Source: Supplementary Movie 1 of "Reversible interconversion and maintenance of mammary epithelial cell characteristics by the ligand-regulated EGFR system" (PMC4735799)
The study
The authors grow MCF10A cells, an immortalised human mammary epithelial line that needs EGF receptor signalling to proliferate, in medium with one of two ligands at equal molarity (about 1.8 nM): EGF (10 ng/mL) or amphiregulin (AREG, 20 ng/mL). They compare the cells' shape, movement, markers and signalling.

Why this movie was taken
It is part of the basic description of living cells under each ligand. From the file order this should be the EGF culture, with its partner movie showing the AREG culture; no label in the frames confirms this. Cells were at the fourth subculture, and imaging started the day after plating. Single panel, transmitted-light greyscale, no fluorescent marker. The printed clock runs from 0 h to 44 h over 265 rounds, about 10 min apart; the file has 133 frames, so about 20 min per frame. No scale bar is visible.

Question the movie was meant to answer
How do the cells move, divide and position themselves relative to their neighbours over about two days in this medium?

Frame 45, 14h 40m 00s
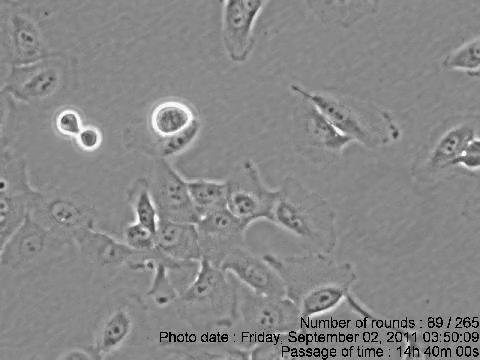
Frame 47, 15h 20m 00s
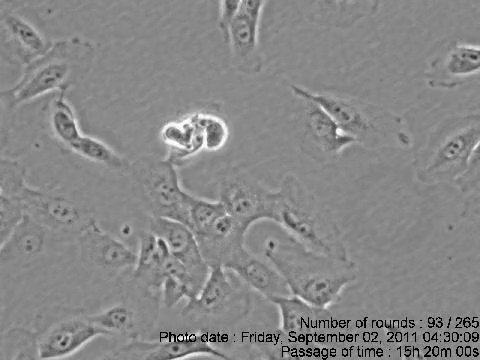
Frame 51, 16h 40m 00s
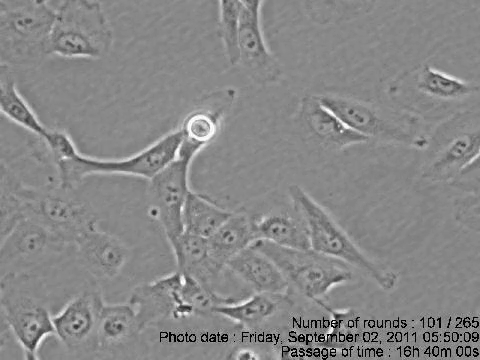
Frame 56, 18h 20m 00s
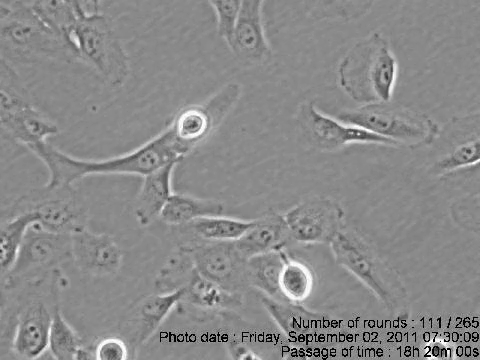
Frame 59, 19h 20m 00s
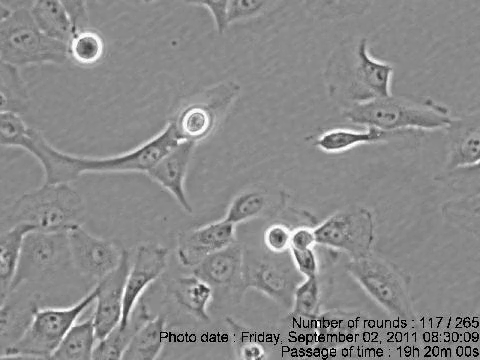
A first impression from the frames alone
A probable daughter stays round on its neighbour for about six hours, then spreads as that neighbour divides. Seen: after the blebbing division (frame 47), a small phase-bright sphere sits on the flat partner from about frame 48 to 65. It stays bright while the partner extends and retracts a long lamella. The partner then rounds with dark internal bands (frame 63) and divides, and the sphere becomes a polygonal cell with a nucleus between the new daughters (frame 66). Established: mitotic rounding can lead to entosis-like cell-in-cell structures in epithelial cells, and inner cells can sometimes escape alive. Inference: the sphere may have been perched on, or partly enclosed by, its neighbour and cut off from the substrate, and the partner's mitotic rounding may have exposed substrate or released it. Coincidence or independent recovery is possible, and this is a single case.

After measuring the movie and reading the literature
Newborn cell stays round atop neighbour, then spreads
One newly divided breast cell sat as a ball over a neighbouring cell for about six hours and flattened as that neighbour divided, but in the two other such events whose outcome could be seen the neighbour did not divide, so the link to the neighbour's division may be coincidence.

What is untested comes first. No z-section or membrane label exists for these cells and I did not time every division, so the cause of the long rounding, and any role of the neighbour's division, is inference.

The event itself is there. A mother cell rounds against and partly over a flat neighbour (frames 45-46), divides with blebbing (47), and one daughter flattens to the left. The other stays as a bright ball over the neighbour, whose nucleus shows under it in frames 48-50. A ring filter finds the ball in all 18 frames from 48 to 65 at a radius of about 11 px. Its area is a little over half the mother's, fitting one daughter. The neighbour rounds at 63, is a sphere at 64 and has split by 65. At 66 the ball is a flat, nucleated polygon between the new daughters, and all three stay flat through frame 73. Birth to spreading takes about six hours.

The likeliest reading is that the daughter was short of free surface until the neighbour drew back. The narrower claim, that the neighbour's mitosis released it, rests on 1 of 3 events with a visible outcome. In the second, also in this movie, a round daughter elongates by frames 76-77 over a neighbour that stays flat. In the third, in Movie 3, two daughters stay round on a large flat cell for about 4.7 hours and lose their bright rim at frames 107-108, beside a host nucleus still in interphase. A free margin arrives there about then, but the pair looks granular and the file ends. A fourth case is cut off. Coincidence is therefore a strong rival; on an assumed 20-hour cycle it would happen in about one such case in twelve.

Enclosure in the neighbour is less likely but not excluded. The rim is bright and closed in most frames, yet at frame 63 it is broken where the neighbour's outline overlaps it (score 0.74), and the neighbour's nucleus is hidden in frames 51-62. In adherent MCF7 cells, mitotic entosis mostly kills the inner cell; this one lived.

The paper prints this field in Figure 1d at 18 h, ball visible, one nucleus marked on the stack, without comment. Its text uses the movie for migration and clustering. Supplementary Figures 1 and 7 were known only from legends. The nearest work I opened is mitotic entosis (PMC5505699). What remains new is a single timing match. Spreading times for every daughter born over a neighbour, with z-stacks, would settle it.

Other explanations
1. Independent recovery coinciding with partner division, probability 0.3. For: one event chosen after the fact; 2 of 3 events needed no neighbour mitosis; with an assumed 20 h cycle, a division within two frames either side would occur by chance about 8% of the time. Against: the sphere flattens directly in the space between the new daughters. 2. Partial or full entosis with live release, probability 0.1. For: rounding in mitosis over a neighbour is how mitotic entosis begins; partner nucleus hidden in frames 51-62; at frame 63 the sphere's upper outline lies within the partner's outline. Against: otherwise a bright, closed rim; no vacuole or crescent nucleus seen; side by side at frame 64. One focal plane cannot exclude wrapping. 3. Damaged or debris, 0.02: it becomes a nucleated flat cell. 4. Wrong lineage, 0.03: the blebbing division hides one 20 min step.

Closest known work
Nearest opened: PMC5505699 (Durgan 2017, passages read). In attached epithelial and cancer cells, a mitotic cell or a daughter can be internalised by an adherent neighbour, and death is the main fate of the inner cell. Same: a daughter associating with a flat neighbour at division. Different: here no engulfment is shown, the cell survives and spreads, and the partner divides into two. What is left as new is one timing coincidence between partner division and spreading. PMC5624876 (opened by word search only, no matching passage). Abstract only: PMC7614879 (Ras-ERK changes rounding and respreading) and PMC4696517 (mitotic MDCK cells escape confinement upward and daughters return).

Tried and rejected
Brightness-and-solidity segmentation lost the sphere where rims merged; replaced by the ring filter. At the same absolute threshold the filter found little in the dimmer movies, so that null was not used. A noise-scaled threshold found more but made false tracks in Movie 5 after an intensity jump at frames 36-41; discarded. Movie 2 spheres at frames 8-10 and 18 were ordinary mitoses that spread within a few frames. Movie 3 frames 48-57 and 70-75 were a daughter on its sister and an ordinary division, both quick. Long tracks at the start of Movies 3 and 6 were not traced to a division. The identity of Movies 3-6 by treatment was not established. A search for cells perched on other cells returned nothing relevant.

